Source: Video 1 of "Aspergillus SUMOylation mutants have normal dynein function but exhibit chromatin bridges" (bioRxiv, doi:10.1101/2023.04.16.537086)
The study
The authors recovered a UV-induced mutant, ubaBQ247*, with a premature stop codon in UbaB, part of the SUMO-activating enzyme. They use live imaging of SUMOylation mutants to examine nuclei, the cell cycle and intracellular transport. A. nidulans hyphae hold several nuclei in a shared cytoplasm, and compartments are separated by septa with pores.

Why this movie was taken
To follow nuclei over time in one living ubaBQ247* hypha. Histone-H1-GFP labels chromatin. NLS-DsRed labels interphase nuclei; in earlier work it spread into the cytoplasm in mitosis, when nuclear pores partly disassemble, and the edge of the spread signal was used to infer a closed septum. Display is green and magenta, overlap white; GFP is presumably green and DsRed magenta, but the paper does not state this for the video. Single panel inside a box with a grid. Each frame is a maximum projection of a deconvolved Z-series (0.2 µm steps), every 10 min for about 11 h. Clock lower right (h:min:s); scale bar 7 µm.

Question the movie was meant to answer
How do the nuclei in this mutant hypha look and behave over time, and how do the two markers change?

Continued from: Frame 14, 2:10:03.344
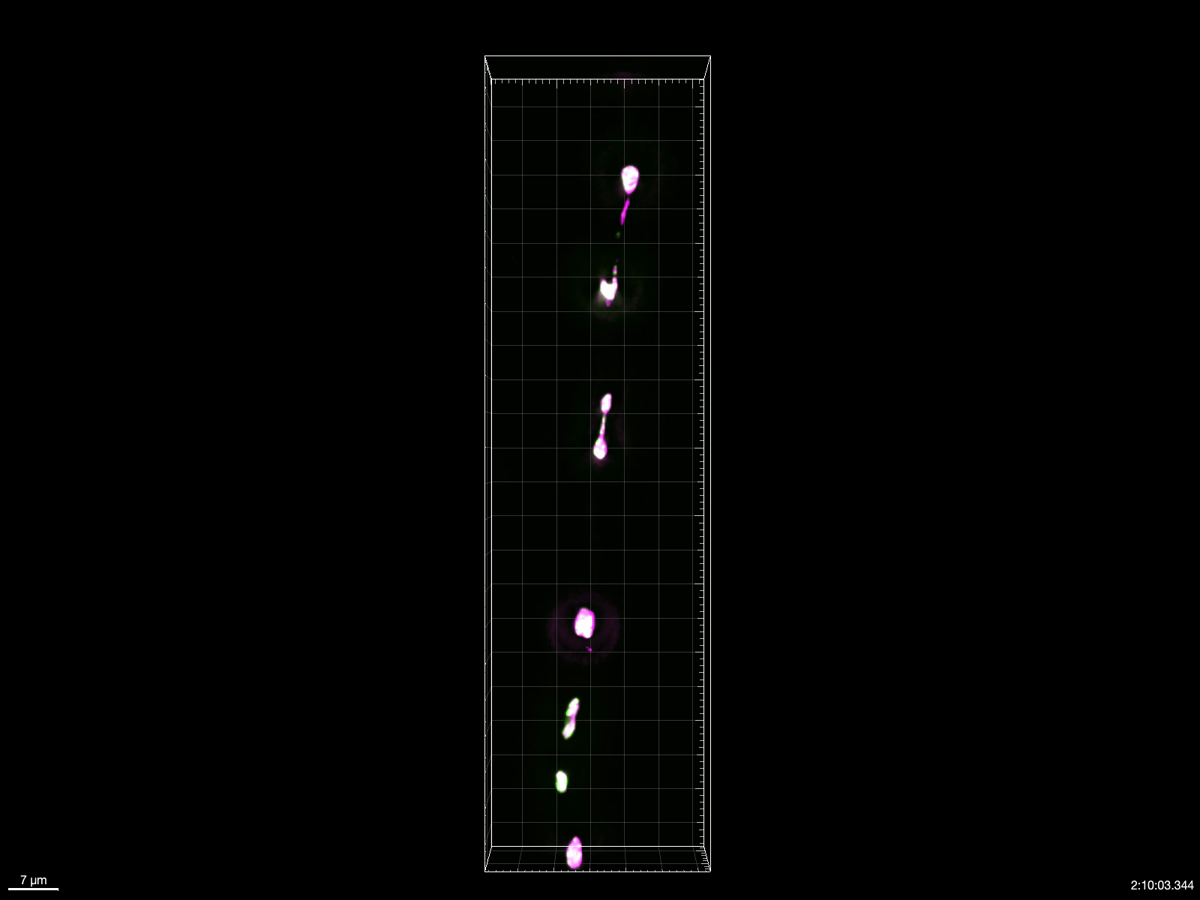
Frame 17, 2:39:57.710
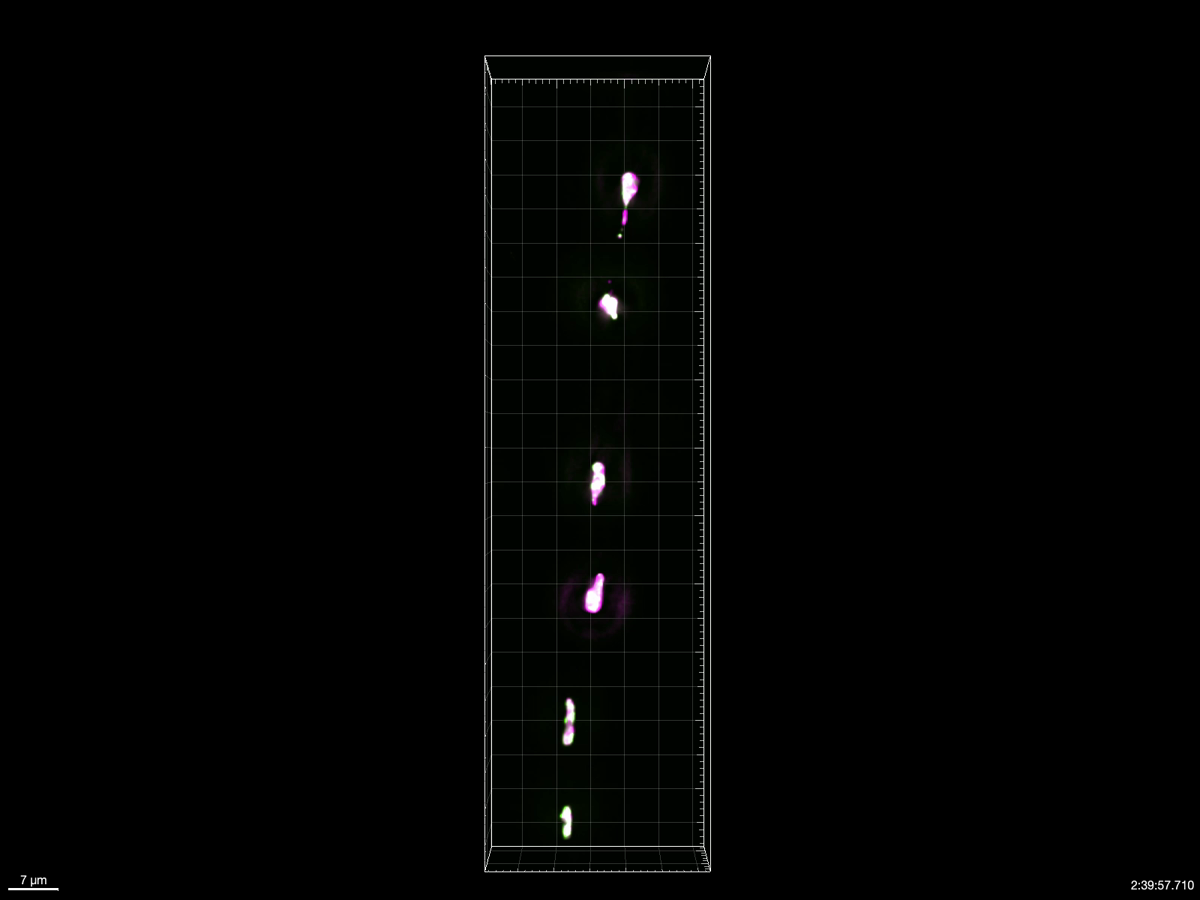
The hyphal compartment stays in interphase, with NLS-DsRed held in its nuclei, while incompletely separated chromatin is pulled back together. Within ten minutes the dumbbell's thin bridge shortens and its lobes collapse into one rod, mainly by the rear lobe moving forward. The result looks like a single irregular nucleus rather than two daughters, though lobes pressed together without merging would look the same; slack or recoiling chromatin and envelope could both drive this. Farther ahead, the pair I called merged still shows two H1-GFP lobes around an H1-poor, DsRed-bearing waist, perhaps a nucleolus within shared envelope.

The rod advances about 7 µm, then it, the nucleus ahead and the two-lobed body all move 3–5 µm rearward. Flow could contribute, but the H1-rich nucleus beyond them still creeps forward, so motors probably act too. The foremost nucleus leaves the field.

At the inferred septum, the small H1-GFP dot brightens and holds the position of the old bridge's bead, perhaps chromatin caught in the pore. DsRed beads from the nucleus in front briefly reach it, then disappear as that nucleus retreats about 2 µm from the septum and rounds up, suggesting a stretched thread has broken or thinned.

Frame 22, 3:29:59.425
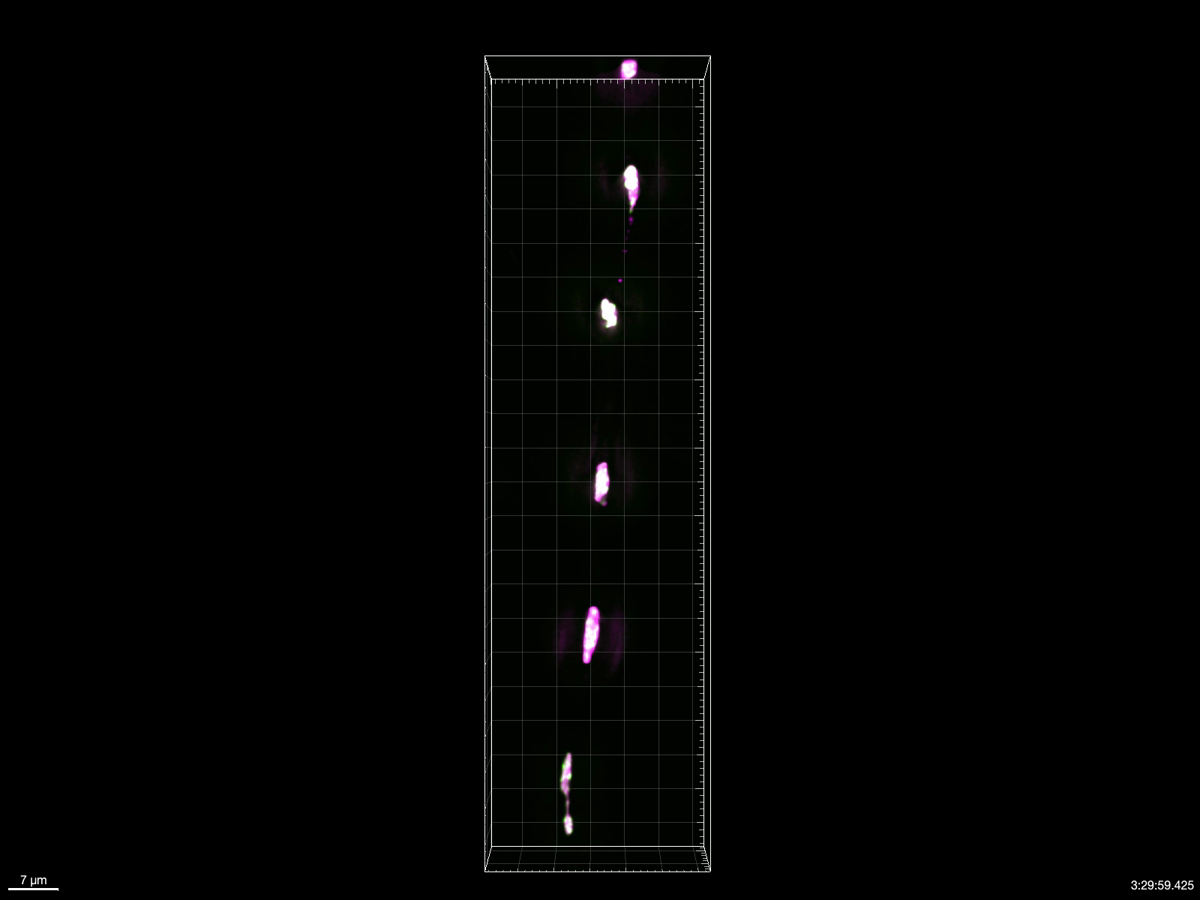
Motors or flow are now probably stretching an incompletely divided nucleus without a new mitosis. The two-lobed body first compacts into a rod, then draws out a rearward tail, and by 3:19:58 reopens into a dumbbell. By 3:29:59 its unequal lobes sit about 7 µm apart on a thin strand, mainly NLS-DsRed, having moved roughly 10 µm toward the presumed tip. The lobes keep DsRed, so this is interphase, and the earlier apparent merger did not resolve the connection. The nucleus behind it elongates to about 8 µm and advances about 5 µm, whereas the former dumbbell rod only wobbles, so transport remains uneven.

At the inferred septum, the H1-GFP dot disappears, and DsRed beads now lie as much as 6 µm beyond its position, toward the nucleus ahead. The rear stump may be threading through a reopened interphase pore, although a shed bead is possible.

The H1-rich nucleus leaves the field ahead, while a DsRed-filled nucleus enters from behind.

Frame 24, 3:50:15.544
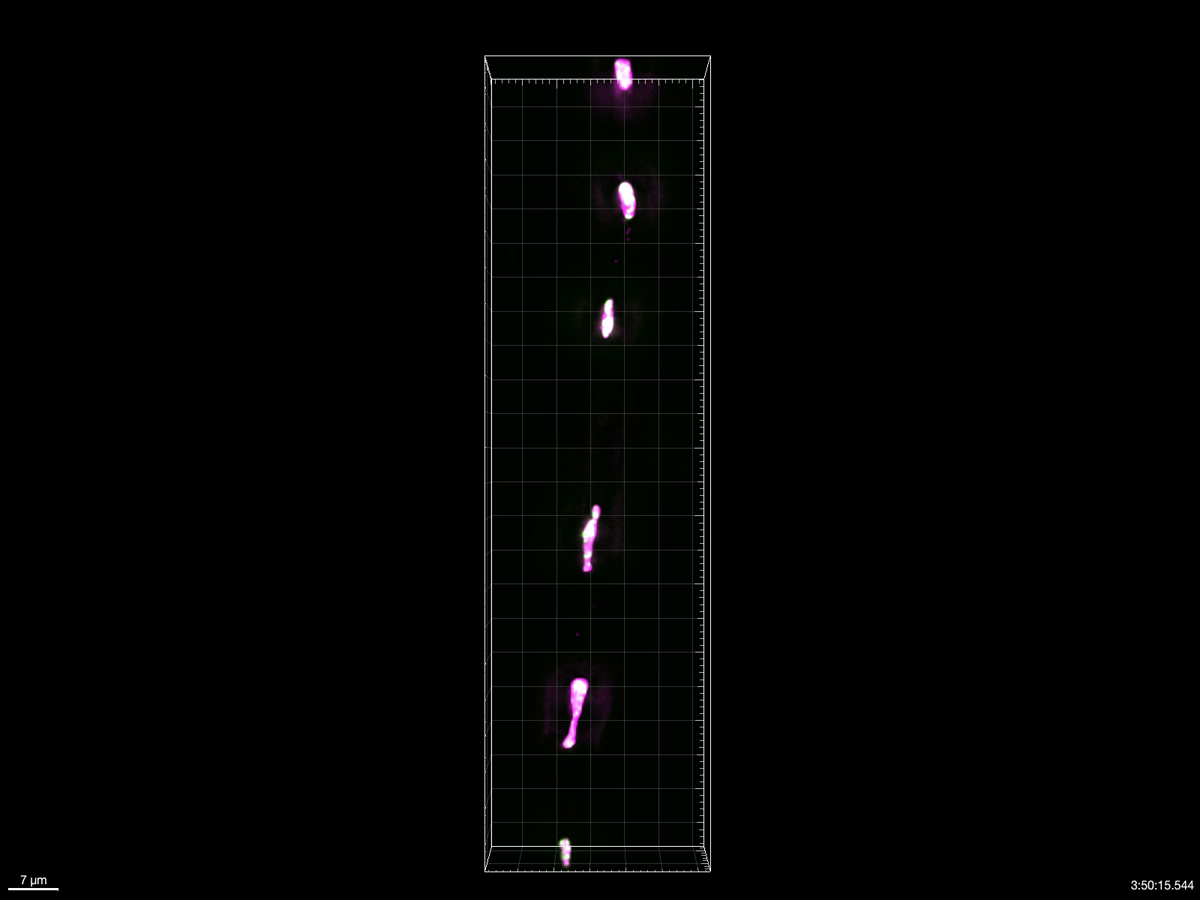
The nuclei are probably being pulled locally by motors during interphase, since two now advance with narrow leading ends instead of trailing tails. In the first ten minutes the former dumbbell rod moves about 7 µm toward the presumed tip behind a thin, DsRed-rich forward process, then stalls as it reshapes into a beaded body with a small rear knob. Its old lobes may therefore never have fully merged, though fresh stretching could also form the knob. The nucleus ahead does most of its moving later, advancing 8–10 µm with a tapered front. Such staggered runs fit poorly with uniform flow alone.

The connected pair farther ahead keeps advancing, and its front lobe leaves the field, so whether they remain linked is unknown.

Around the inferred septum, the rear nucleus moves about 2.5 µm forward and loses its cone, while its DsRed beads become fewer and fainter. The stump probably shortened or broke. All visible nuclei retain NLS-DsRed.

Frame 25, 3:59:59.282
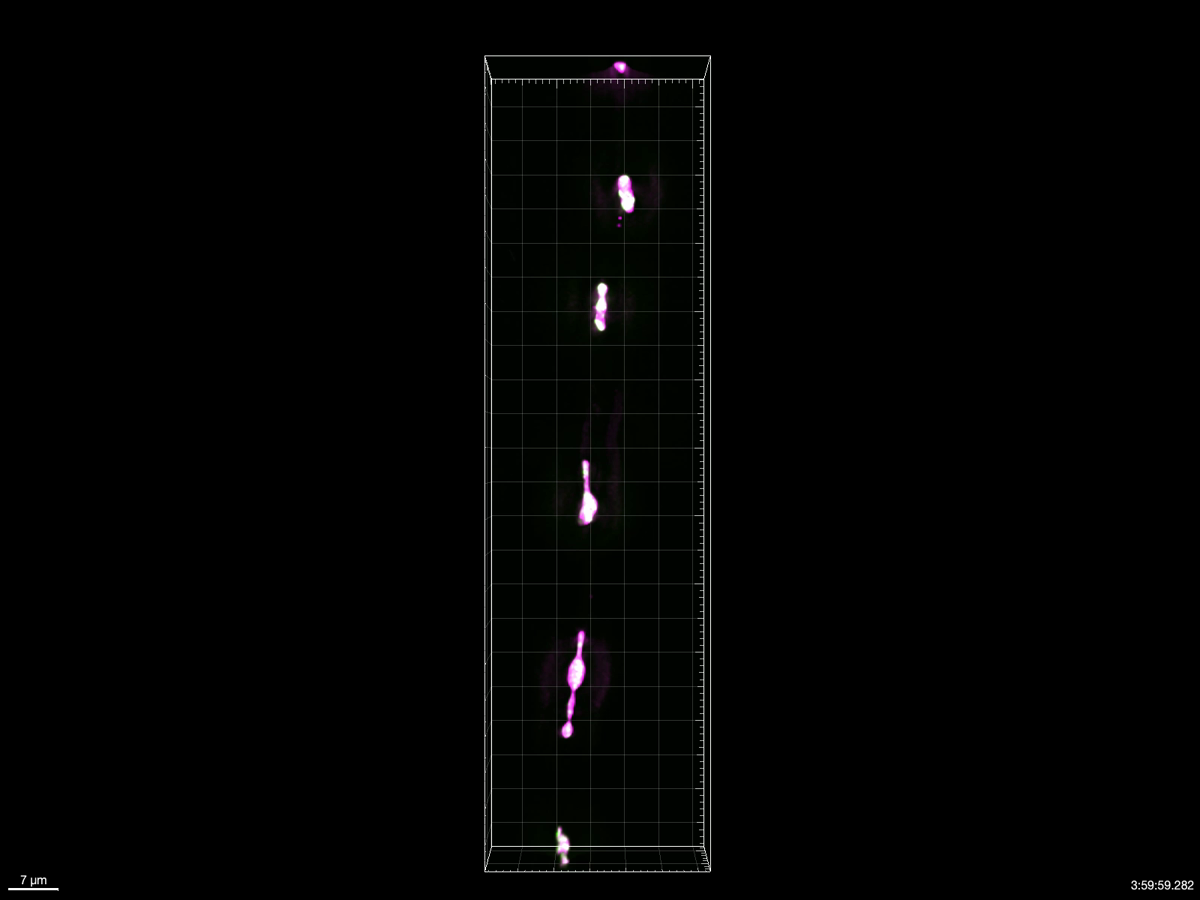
Nuclear transport reverses while the compartment stays in interphase. All the nuclei shift away from the presumed tip, but unequally, and two are pulled into long shapes. The former dumbbell rod's body moves about 4 µm rearward, and its small rear knob becomes a narrow process reaching about 4–5 µm beyond the main chromatin mass. The nucleus ahead stretches from about 10 to 15 µm. Its main body backs up about 3 µm behind a new rear process, while its forward end lags, leaving a DsRed-rich knob on a beaded neck. H1-GFP stays mostly in the main body.

A shared rearward flow may contribute, but the new leading processes favour local pulling on the envelope, probably by microtubule motors such as dynein. The lagging forward knob could be anchored, pulled the opposite way or simply dragged.

The nuclei on either side of the inferred septum shift only 1–1.5 µm rearward and look more lobed, perhaps from uneven chromatin packing. Every nucleus retains NLS-DsRed, so even strong stretching causes no obvious leakage.

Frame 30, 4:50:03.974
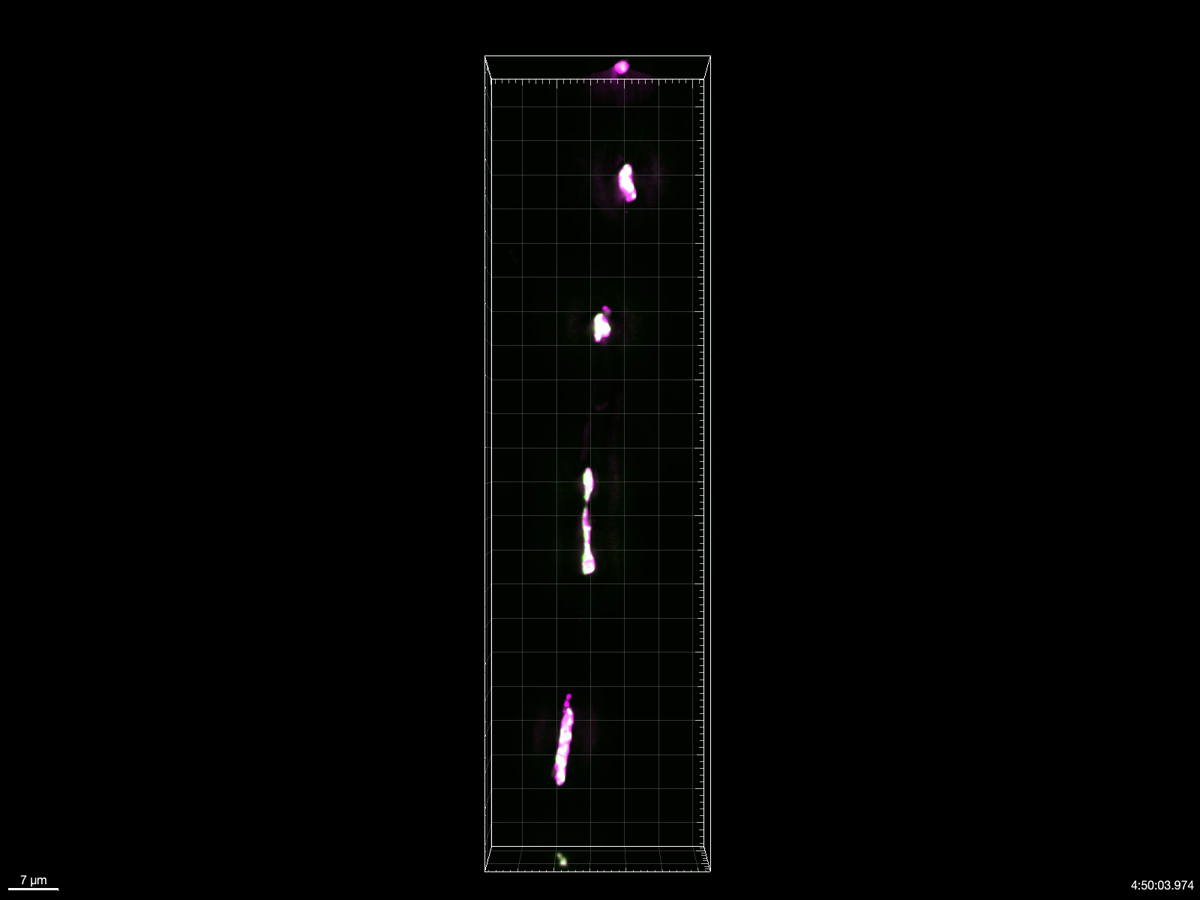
The compartment remains in interphase, but its nuclei keep changing shape as chromatin shifts within connected envelopes. The former dumbbell rod first compacts, then stretches to about 12 µm within ten minutes, thins into lobes, briefly evens out, and reopens to about 15 µm. Its two H1-GFP masses now share a narrow strand, supporting my suspicion that they never fully merged. The nucleus ahead does the reverse: H1-GFP spreads into its processes as it shortens from about 16 to 11 µm, becoming a thick rod with a DsRed-rich rear tip that then moves toward the presumed tip. Opposing motor pulls and elastic recoil could explain both.

The lobe at the forward edge drifts back, exposing a fine, H1-rich strand reaching out of view, so it is probably still tied to its partner by chromatin. It then leaves almost entirely.

The nucleus ahead of the inferred septum rounds up, advances 2–3 µm and gains a DsRed-rich rear knob, while the beads behind it disappear. Envelopes still retain NLS-DsRed.

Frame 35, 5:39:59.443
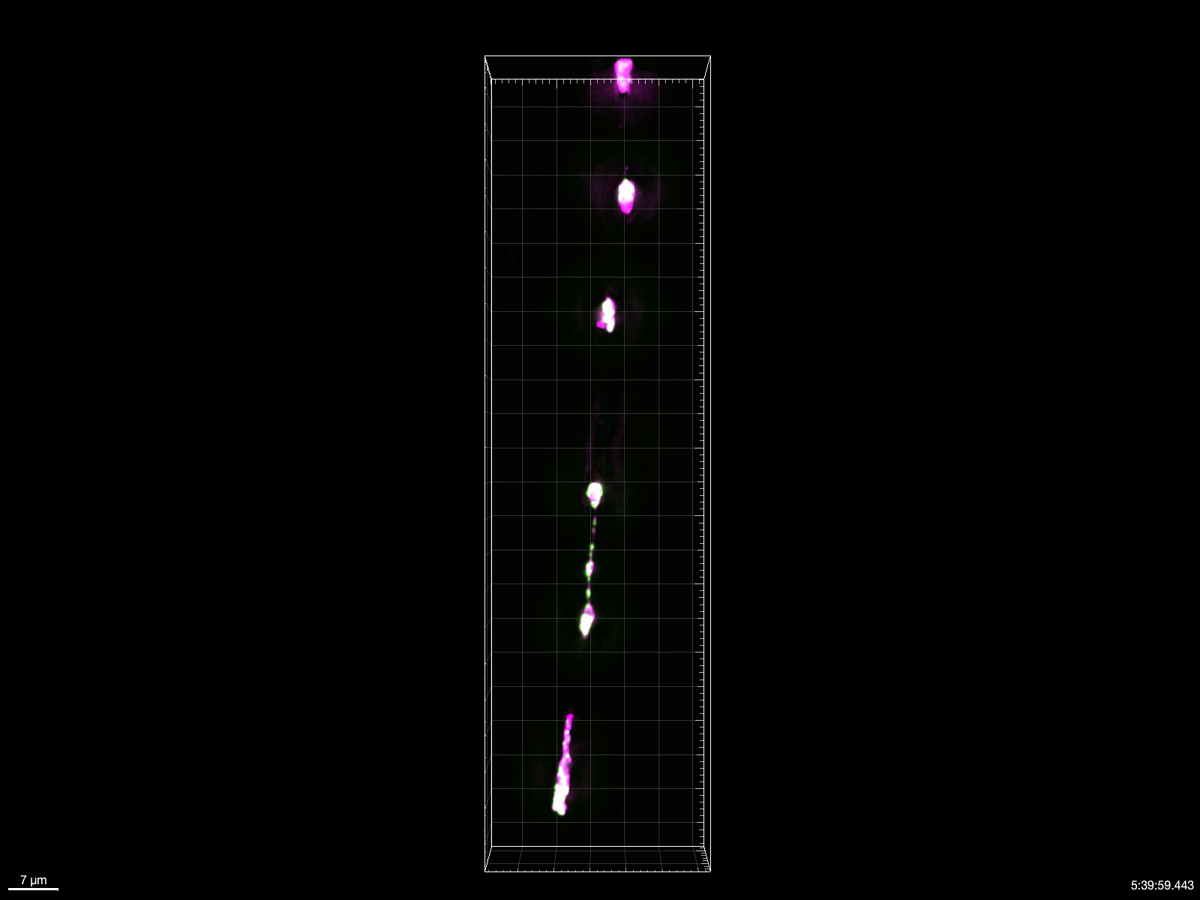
The former dumbbell nucleus is still trapped in its failed division and is pulled apart again in interphase. It first shortens from about 15 to 10 µm as a lumpy rod, then its front lobe runs ahead while the rear lobe shifts little, stretching it to about 22 µm by 5:39:59. H1-GFP beads line the thin strand and share a central swelling with NLS-DsRed, so chromatin itself probably bridges the lobes. They have now come together and reopened again without becoming either one compact nucleus or two.

The nucleus ahead sends its DsRed-rich, H1-poor extension rearward, then forward, then rearward again, finally packing H1-GFP into its front half. The nucleus ahead of the septum likewise shifts its knob from rear to front. Alternating motor pulls seem likelier than steady flow, though rotation could contribute.

NLS-DsRed stays nuclear, so no mitosis was caught during nearly four hours. Cell-cycle delay is possible, but without a control it remains a guess.

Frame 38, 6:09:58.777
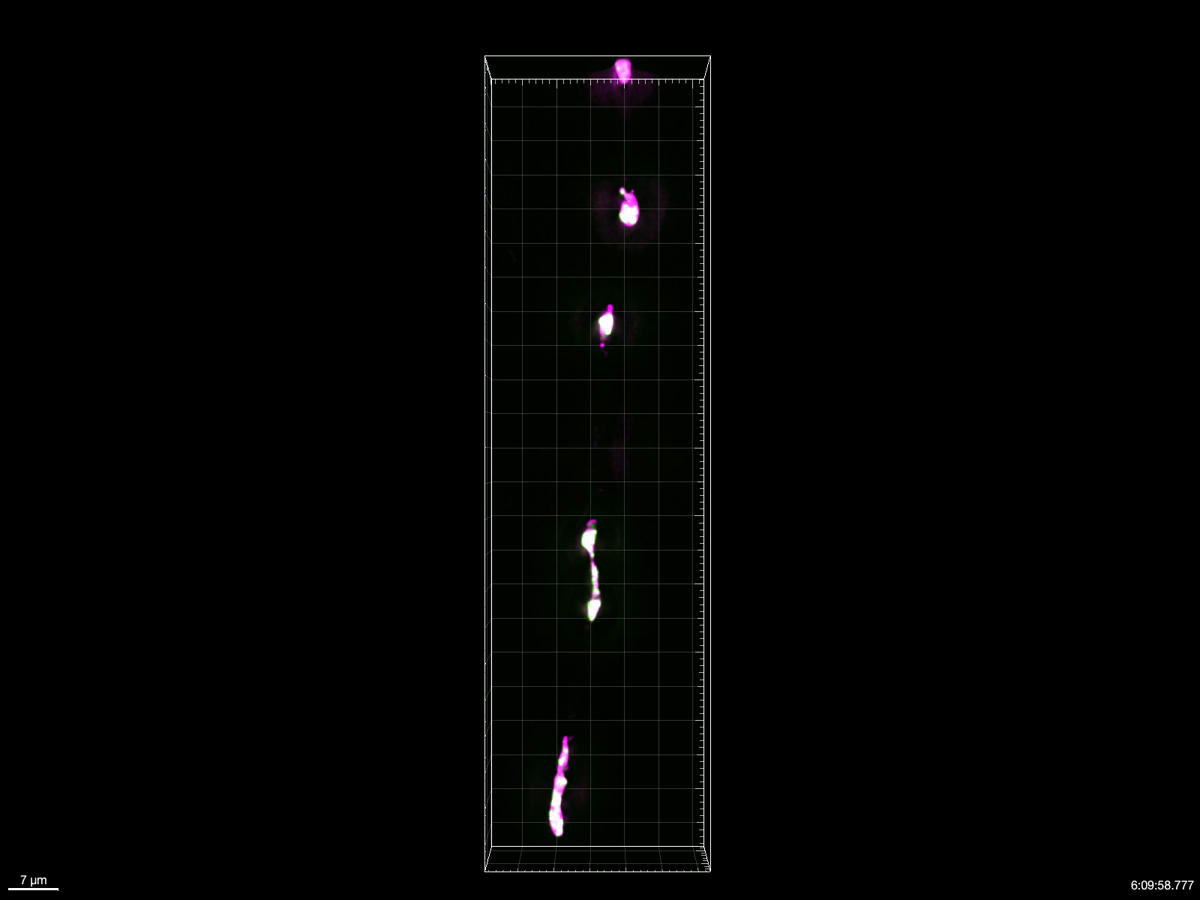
The joined nucleus behaves like a stretched link that slackens and is then carried whole. By 5:49:58 it has shortened from about 22 to 16 µm, mostly because the front lobe falls back 6–7 µm while the rear lobe shifts little. Loss of a forward pull followed by elastic recoil would fit, though a rearward motor pull is possible. The strand then thickens and carries more H1-GFP, suggesting that chromatin relaxes into it. In the last ten minutes the whole body advances about 6 µm at nearly constant length (about 14 µm), trailing a new DsRed-rich tip, so both lobes are still tied.

The nucleus ahead spreads H1-GFP from its front half back along its length within ten minutes, so its chromatin is mobile inside the elongated envelope. Near the inferred septum, the nucleus in front gains DsRed-rich knobs at both ends, perhaps from opposing pulls, while the one behind advances about 3 µm with its H1-poor part now trailing. NLS-DsRed stays nuclear, so interphase continues.

